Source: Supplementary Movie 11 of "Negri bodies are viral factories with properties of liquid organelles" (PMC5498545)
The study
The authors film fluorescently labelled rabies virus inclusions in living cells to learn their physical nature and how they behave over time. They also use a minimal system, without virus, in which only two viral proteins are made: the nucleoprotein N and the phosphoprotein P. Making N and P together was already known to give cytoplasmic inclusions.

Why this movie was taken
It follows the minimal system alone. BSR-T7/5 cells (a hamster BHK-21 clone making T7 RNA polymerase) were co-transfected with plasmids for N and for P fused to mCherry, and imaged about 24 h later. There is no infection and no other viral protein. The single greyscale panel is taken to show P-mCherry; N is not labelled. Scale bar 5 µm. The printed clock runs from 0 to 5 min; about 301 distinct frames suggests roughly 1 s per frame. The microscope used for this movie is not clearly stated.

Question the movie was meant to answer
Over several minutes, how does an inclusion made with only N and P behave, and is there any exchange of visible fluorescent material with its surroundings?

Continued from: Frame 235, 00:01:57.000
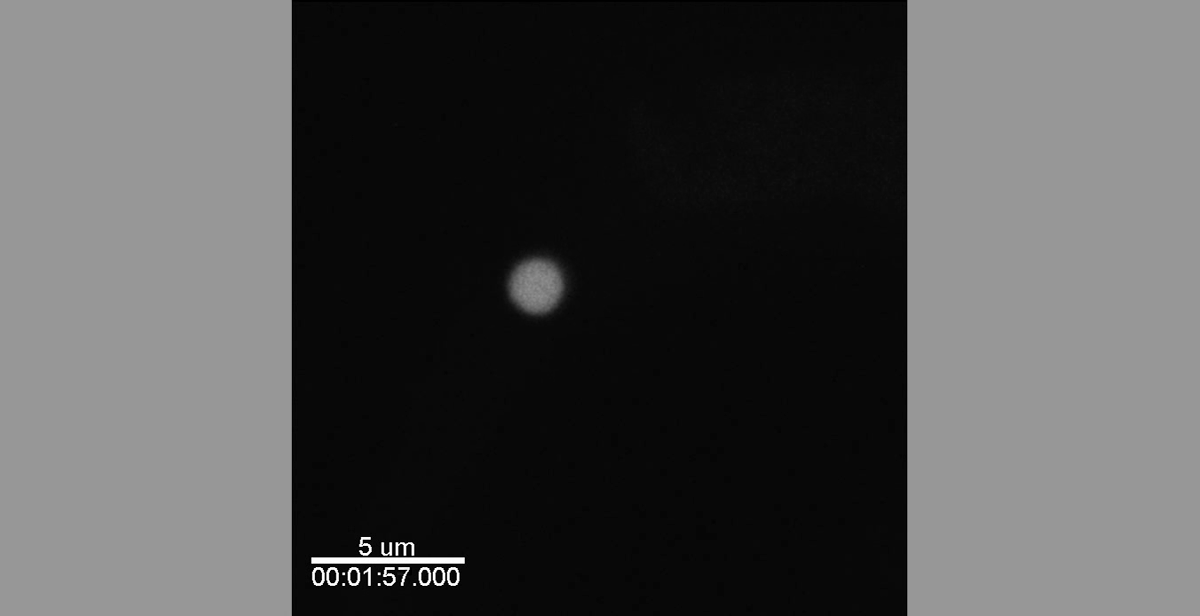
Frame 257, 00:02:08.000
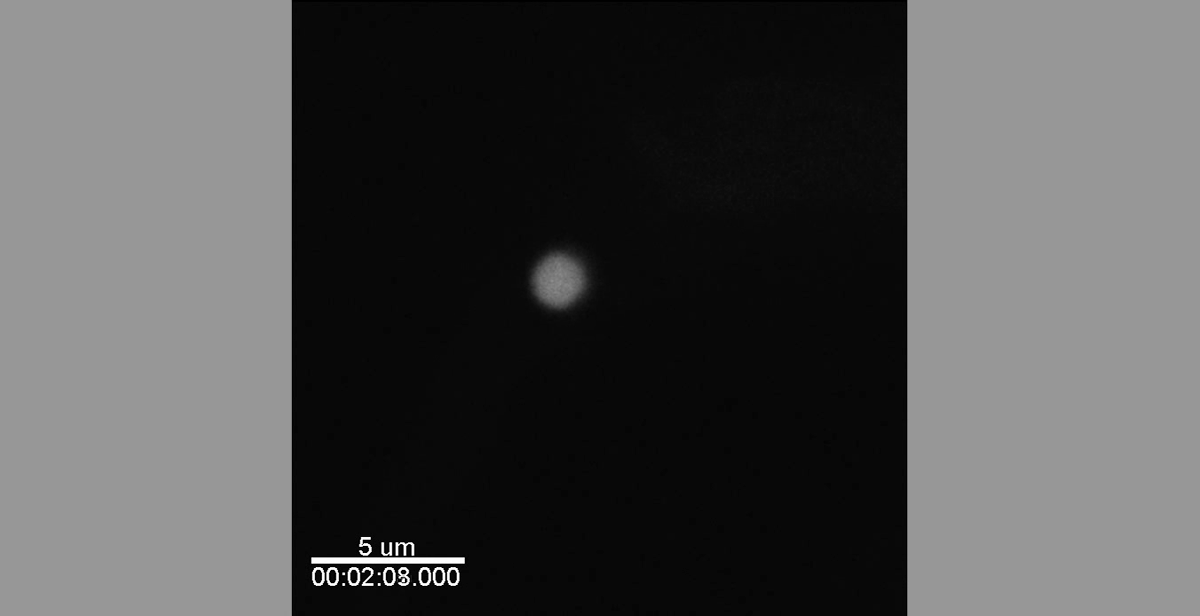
The N–P inclusion turns back toward the haze, ending about 0.75 µm from where it was at 117 s, so its travel away was another short excursion. Most of its steps are about 0.2 µm, but it makes a quick run of about 0.6 µm between 119 and 121 s, falls back by nearly 0.3 µm in the next second, and shifts by nearly 0.4 µm again between 124 and 126 s. Repeated reversals fit changing pushes from the cytoplasm better than sustained transport.

The inclusion becomes skewed and elongated toward the haze at 123–126 s, nearly 20% longer than wide at 124 s, with a flatter flank, and is nearly circular again by 128 s. This could be another squeeze and recovery, but it is weaker evidence than the deformations seen in sharp focus: the signal falls by about 10% at the same time and the edge facing the haze is soft, so a tilt or partial move out of the focal plane could contribute.

A bright, streak-like speck appears in a single frame at 119 s, roughly 6 µm away and outside the cell's faint outline. A detector event or passing particle is therefore far likelier than shed P-mCherry; the inclusion itself visibly gains or loses no material.

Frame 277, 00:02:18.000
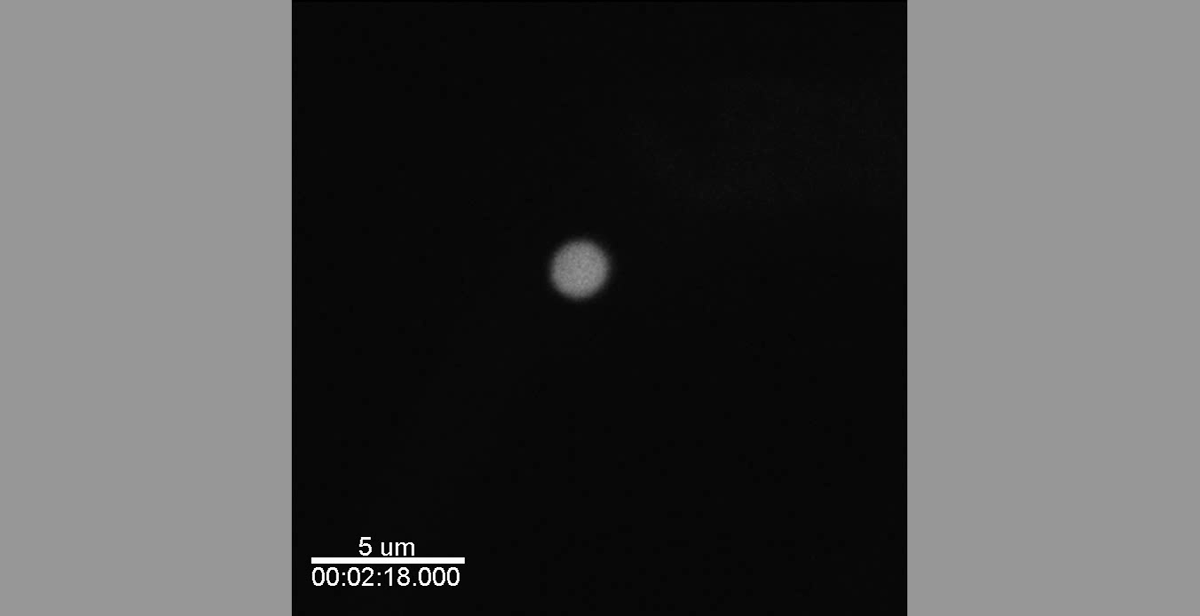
The N–P inclusion is briefly pressed from another side, rounds up, and then moves on. It stays within about 0.1 µm of its place until 132 s, and at about 129–130 s its flank facing away from the haze is flattened and ends in a blunt corner, though the body is only about 8% longer than wide. The outline softens by 132 s and is nearly circular by 133 s, so recovery takes about 3 s, matching the fastest earlier rounding. Motion during the exposure is a poor explanation because the inclusion barely moves then. Earlier dents faced the haze, so unlabelled neighbours probably push from more than one side, although rotation or a soft gel still cannot be excluded.

The inclusion then travels about 0.7 µm toward the haze in uneven steps over 6 s, with a slight squarish distortion at 136 s that is gone by 138 s. Its signal and sharp edge return, supporting the earlier focus-change reading. No P-containing material visibly joins or leaves.

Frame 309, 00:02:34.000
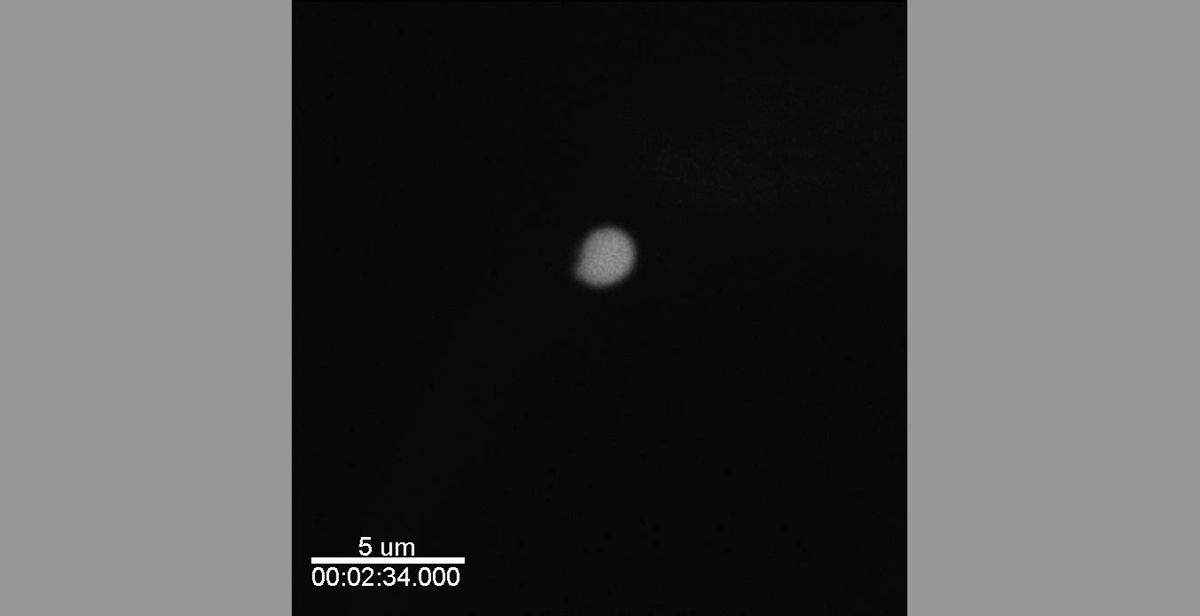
The N–P inclusion is pulled into an asymmetric, tailed shape as it moves off, its most local distortion since the notch at 37 s. It stays within about 0.2 µm and nearly round until 146 s, then shifts about 0.3 µm toward the haze and lengthens along that direction. By 152 s its opposite end is narrowed to a blunt corner. By 154 s the inclusion has jumped another 0.7 µm toward the haze, trailing a small P-mCherry nub a few tenths of a micron long, with a slight concavity beside it.

The nub follows the corner already present at 152 s, so scan skew during the fast step is an unlikely sole cause. Probably the rear is pinned or pinched by an unlabelled structure while the rest is pushed on, drawing out soft material. The nub could instead be a bud starting to form or a small P-containing body merging, but no separate body is visible. Retraction within seconds would support tension-driven recovery; detachment would be the first visible loss of material.

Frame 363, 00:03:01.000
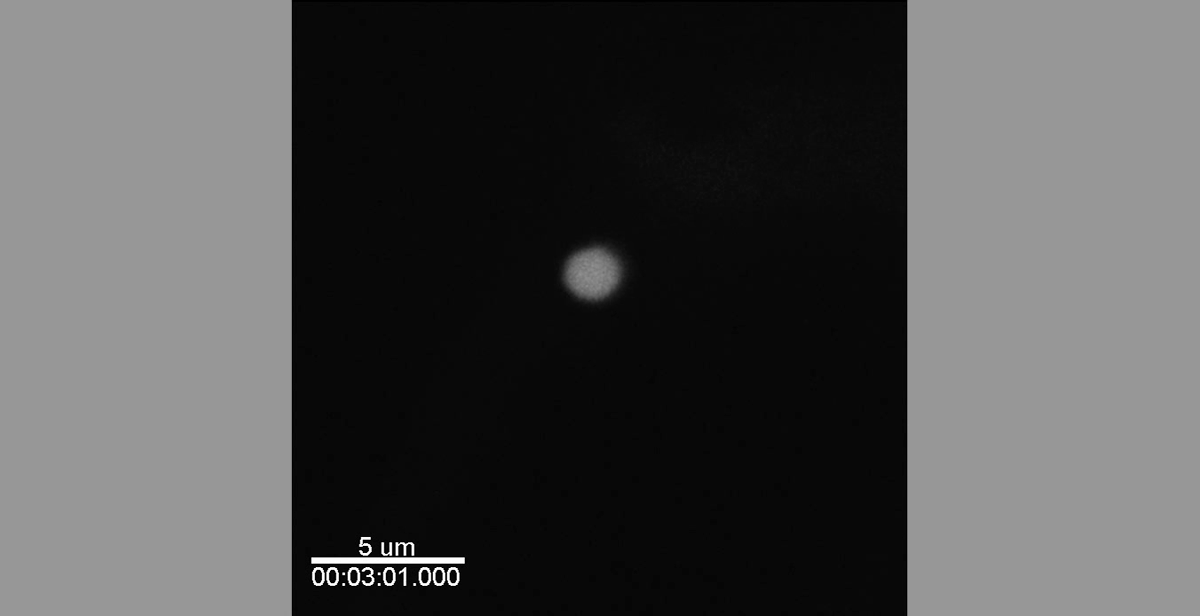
The N–P inclusion takes its P-mCherry nub back in, so the tail was neither a bud that separated nor visible shedding. By about 158 s only a smooth, egg-like elongation along the same axis remains, and by 163 s the outline is nearly circular. Losing a local protrusion within 4 s and rounding within about 9 s fits surface tension smoothing a viscous liquid; elastic recoil, or rotation hiding the nub, remains possible.

The inclusion is then deformed again: at 168 s it is roughly 15–20% longer than wide, with a blunt end toward the haze side, and it is still skewed at 172 s. At 176 s it dims and that side fades into a blurred lobe about half a micron long. Probably that part is bent or drawn out of the focal plane, since no separate body is visible. By 181 s the inclusion is brighter and nearly round, with only a soft fringe there.

Its net drift is only about 0.7 µm away from the haze in 27 s, so it deforms here without travelling far.

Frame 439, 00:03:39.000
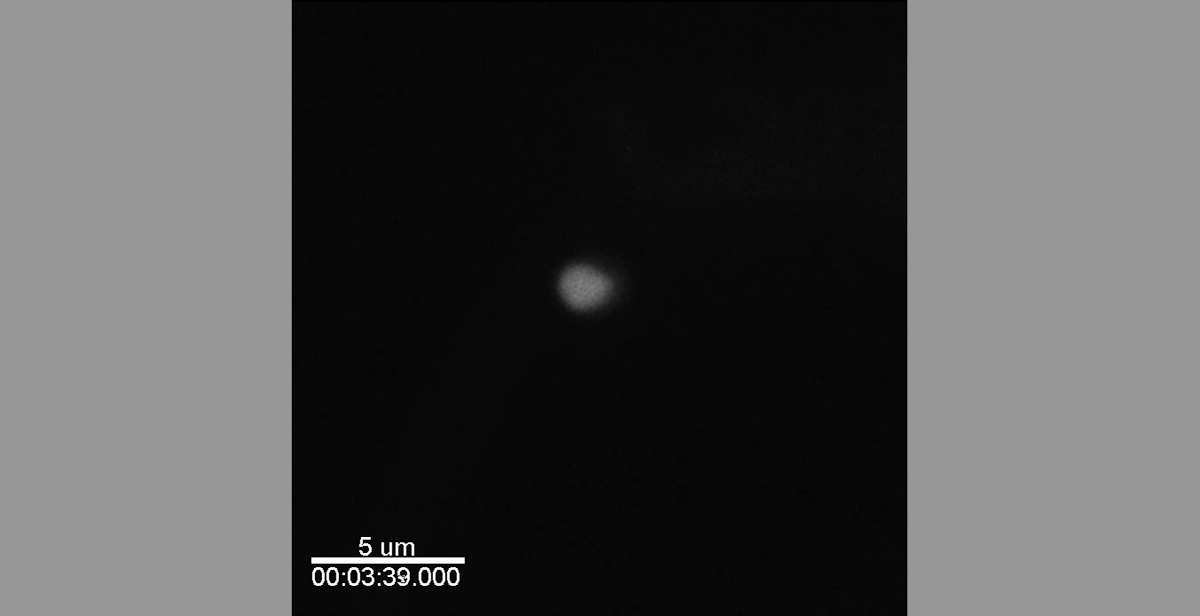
The N–P inclusion is deformed three times in a row, harder than at any earlier point. From 184 s it narrows, and by 188–189 s it is a capsule about 2.0 by 1.2 µm, its waist reduced by about a third and its long axis roughly along the process. Unlabelled structures on its flanks, perhaps cytoskeletal bundles, organelles or the walls of the process mouth, probably pinch it. At 190–193 s one flank dims and blurs, as if that part bends out of the focal plane, so material probably bulges vertically.

Rounding is interrupted. The inclusion is still about 30% longer than wide at 194–198 s and about 20% at 200–201 s. At 203 s it is narrowed again, to 1.7 by 1.2 µm, with its haze-facing side flattened. It is round only by 206 s and stays so until about 211 s. From 212 s it dims, and by 214–216 s it is bean-shaped, about 50% longer than wide, with a true hollow facing the haze. This is the deepest concavity so far. By 219 s it is a taper with a blurred fringe on that side.

Two recoveries, from 203 to 206 s and from 216 to 219 s, take only about 3 s, so soft material under repeated pressure fits well. An elastic body, or a flattened one turning, could also look like this. No separate P-containing body appears.

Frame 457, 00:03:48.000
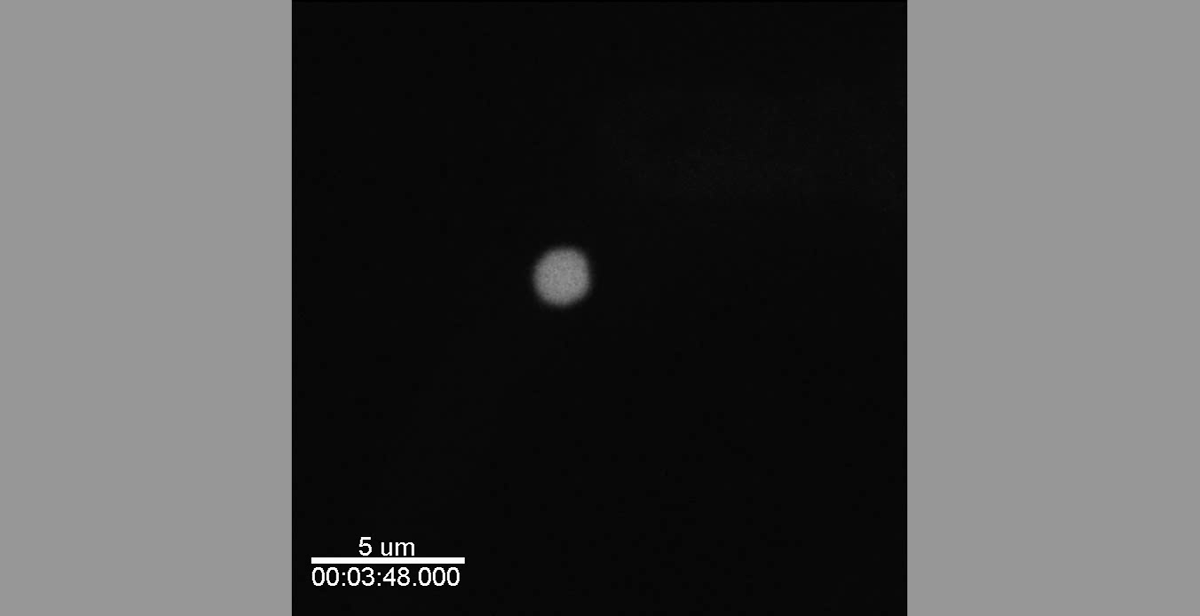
The N–P inclusion draws its blurred taper back in and regains its full P-mCherry signal, so the dimming at 212–219 s was again a shift out of focus, not loss of protein. The taper is still a blunt point at 220 s and only a soft fringe by 222 s. By 224–225 s the inclusion is bright and sharp-edged, with just a slight oblique elongation toward the haze. Surface tension probably pulled the drawn-out part in, but tilting of that part back into the focal plane would look similar, so this recovery is weaker evidence for flow than the earlier deformations seen in focus.

As it rounds, the inclusion moves about 0.8 µm, mostly sideways across the mouth of the process and hardly farther from the haze, with steps of about 0.3 µm at 222–224 s and 226–228 s and a near-pause between. Its haze-facing flank then flattens from 226 s, with a blunt upper corner at 228 s, perhaps a new contact with an unlabelled neighbour. No P-containing body visibly joins or leaves.

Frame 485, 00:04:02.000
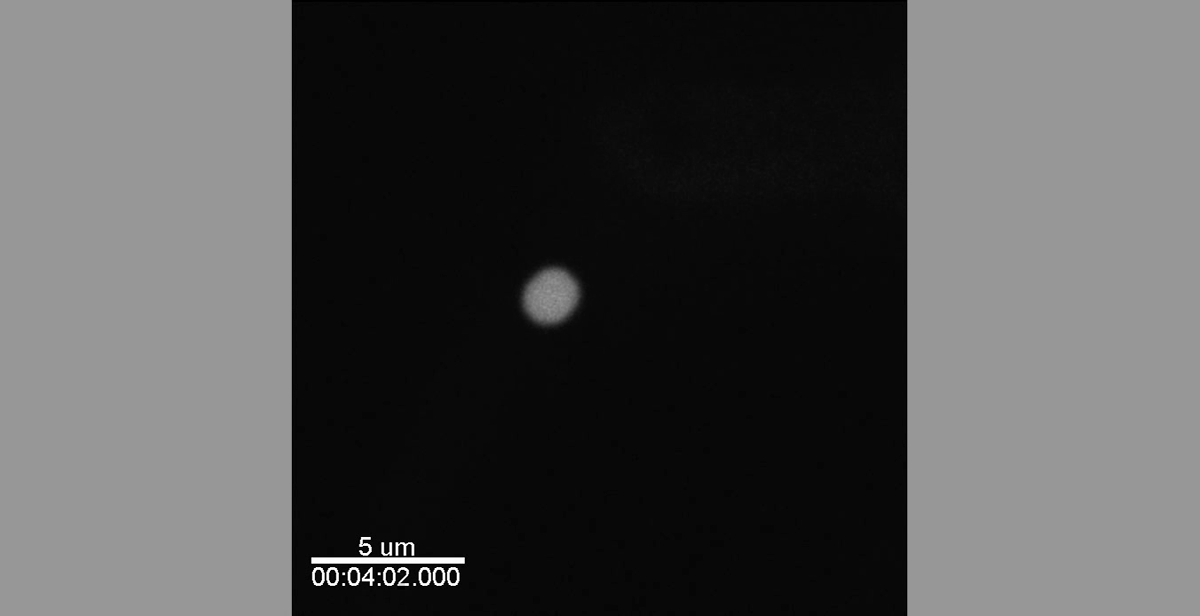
The N–P inclusion stalls against a probable contact, then rounds up and is carried away. From 228 to 235 s it creeps only about 0.2 µm toward the haze, and its squarish outline becomes an oblique egg shape pointing toward the haze, over 20% longer than wide at its clearest at 233 s. By 238 s it is nearly circular. As in earlier cycles, rounding comes as the inclusion begins to retreat, about 0.9 µm away from the haze between 235 and 242 s in uneven steps of about 0.1–0.3 µm per second. Its long axis lies roughly along the process, so neighbours on either flank of the process mouth probably held it in this shape until the contact loosened, letting surface tension smooth it within 3–5 s; elastic recoil or slight rotation would look similar.

A faint corner returns at 240 s, and at 242 s the inclusion is again a slanted oval, about 13% longer than wide, so a new mild squeeze is probably starting. P-mCherry stays even and steady in brightness, so the inclusion remains in focus, with no visible P-containing body joining or leaving.

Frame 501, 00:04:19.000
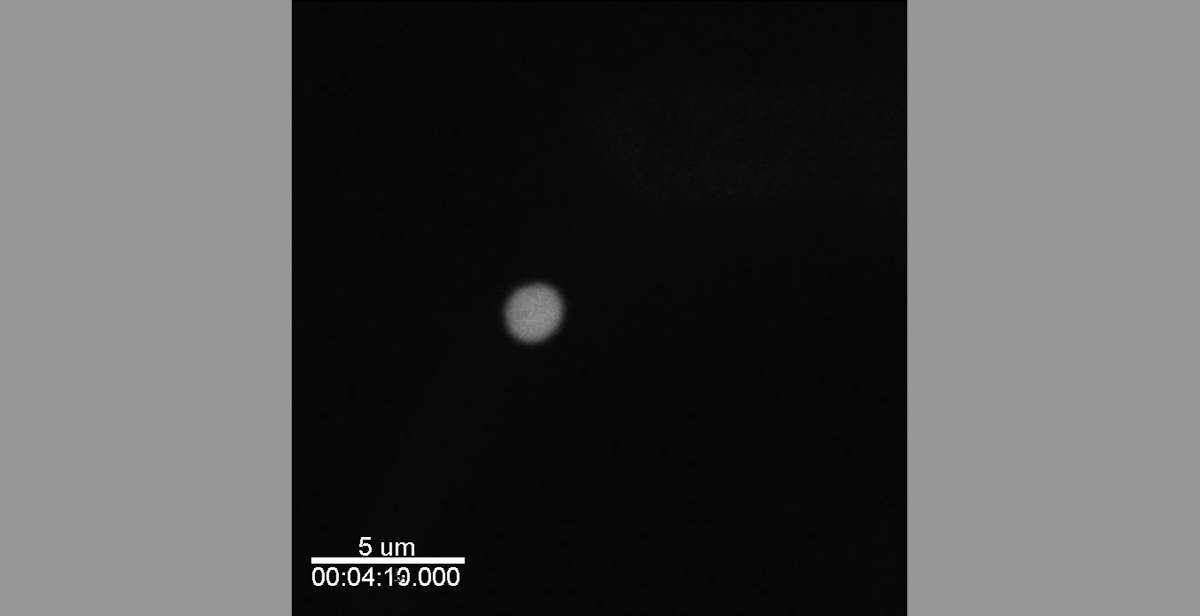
The N–P inclusion continues its retreat from the haze as one soft, intact body, covering about 0.8 µm in the 8 s to 4:10 and moving into the mouth of the narrow process. It almost pauses at first (about 0.1 µm by 244 s), moves about 0.3 µm by 246 s, then slows gradually. This gentle, uneven travel still fits cytoplasmic flow or pushes from unlabelled neighbours.

During the pause, the inclusion is a slanted oval, 15–20% longer along the axis pointing toward the haze, with flattened flanks. This axis also runs roughly along the process, as expected if it is squeezed from the sides while entering a narrower space. It becomes nearly round by 248 s, then is slightly slanted again, by about 10%, in the last frame. Recovery over about 4 s matches earlier cycles and fits tension-driven rounding, though an elastic gel remains possible.

P-mCherry stays even and bright at a steady diameter near 1.9 µm, and no visible P-containing material joins or leaves.

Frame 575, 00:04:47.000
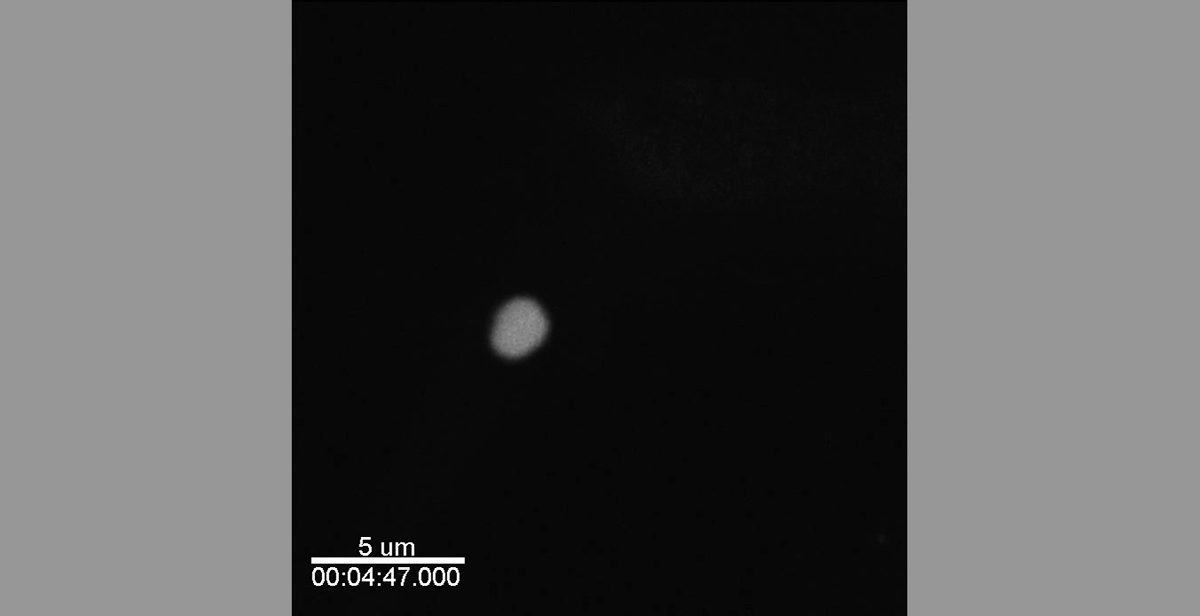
The N–P inclusion is moulded from new sides while nearly caged at the mouth of the process, then rounds up and moves on. For about 31 s, from 4:10 to 4:41, it wanders within less than half a micron, yet it narrows to a blunt corner by 4:14–4:16, becomes an oval with one flattened flank at 4:21–4:22, and by about 4:28 is almost triangular. Several unlabelled neighbours probably press on it at once. It is nearly circular by 4:34, within about 6 s, which fits tension-driven rounding, though elastic recoil or turning of an uneven body could contribute.

From 4:42 the inclusion becomes a slanted oval, 20–30% longer than wide, its long axis roughly along the process, and it moves about 0.8 µm away from the haze by 4:47. It is probably squeezed from the sides as it enters the narrower process. The very faint speck about 14 µm away reappears beyond this cell's visible outline, so nothing links it to the inclusion, which visibly gains or sheds no material.

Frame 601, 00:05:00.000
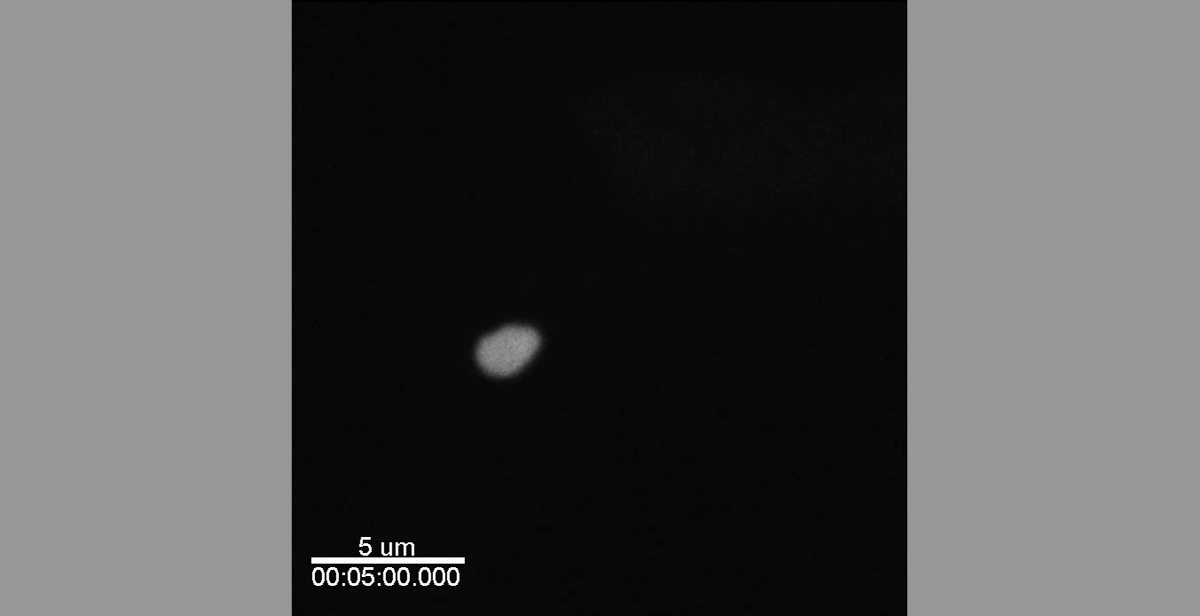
The N–P inclusion ends the movie still squeezed, moving into the narrow process. It moves about 0.5 µm away from the haze by 4:49 and becomes an oval roughly 2.1 by 1.4 µm, about 50% longer than wide, its long axis within roughly 20–30° of the process. It then nearly stalls until 4:56 but stays elongated, and by 5:00, after a further 0.4–0.5 µm, one flank is flat and perhaps faintly hollowed.

Some earlier recoveries took only 3–6 s, so an unconstrained droplet should have rounded here; it has been drawn out since about 4:42, a hold matched only by the repeated squeezing around 3:04–3:25. The process is about 2.5–3 µm wide at this level and may be thinner from top to bottom, so its walls, or the cytoskeleton and organelles crowding it, probably keep pressing on the flanks. Stiffening or a flattened body turned edge-on could look similar, and recovery goes unseen.

Over five minutes, this inclusion made with only N and P persists as one mobile, deformable body. Repeated rounding favours a viscous liquid over an elastic gel without proving it. No visible P-containing body joins or leaves, but molecular exchange and N's behaviour remain untested.

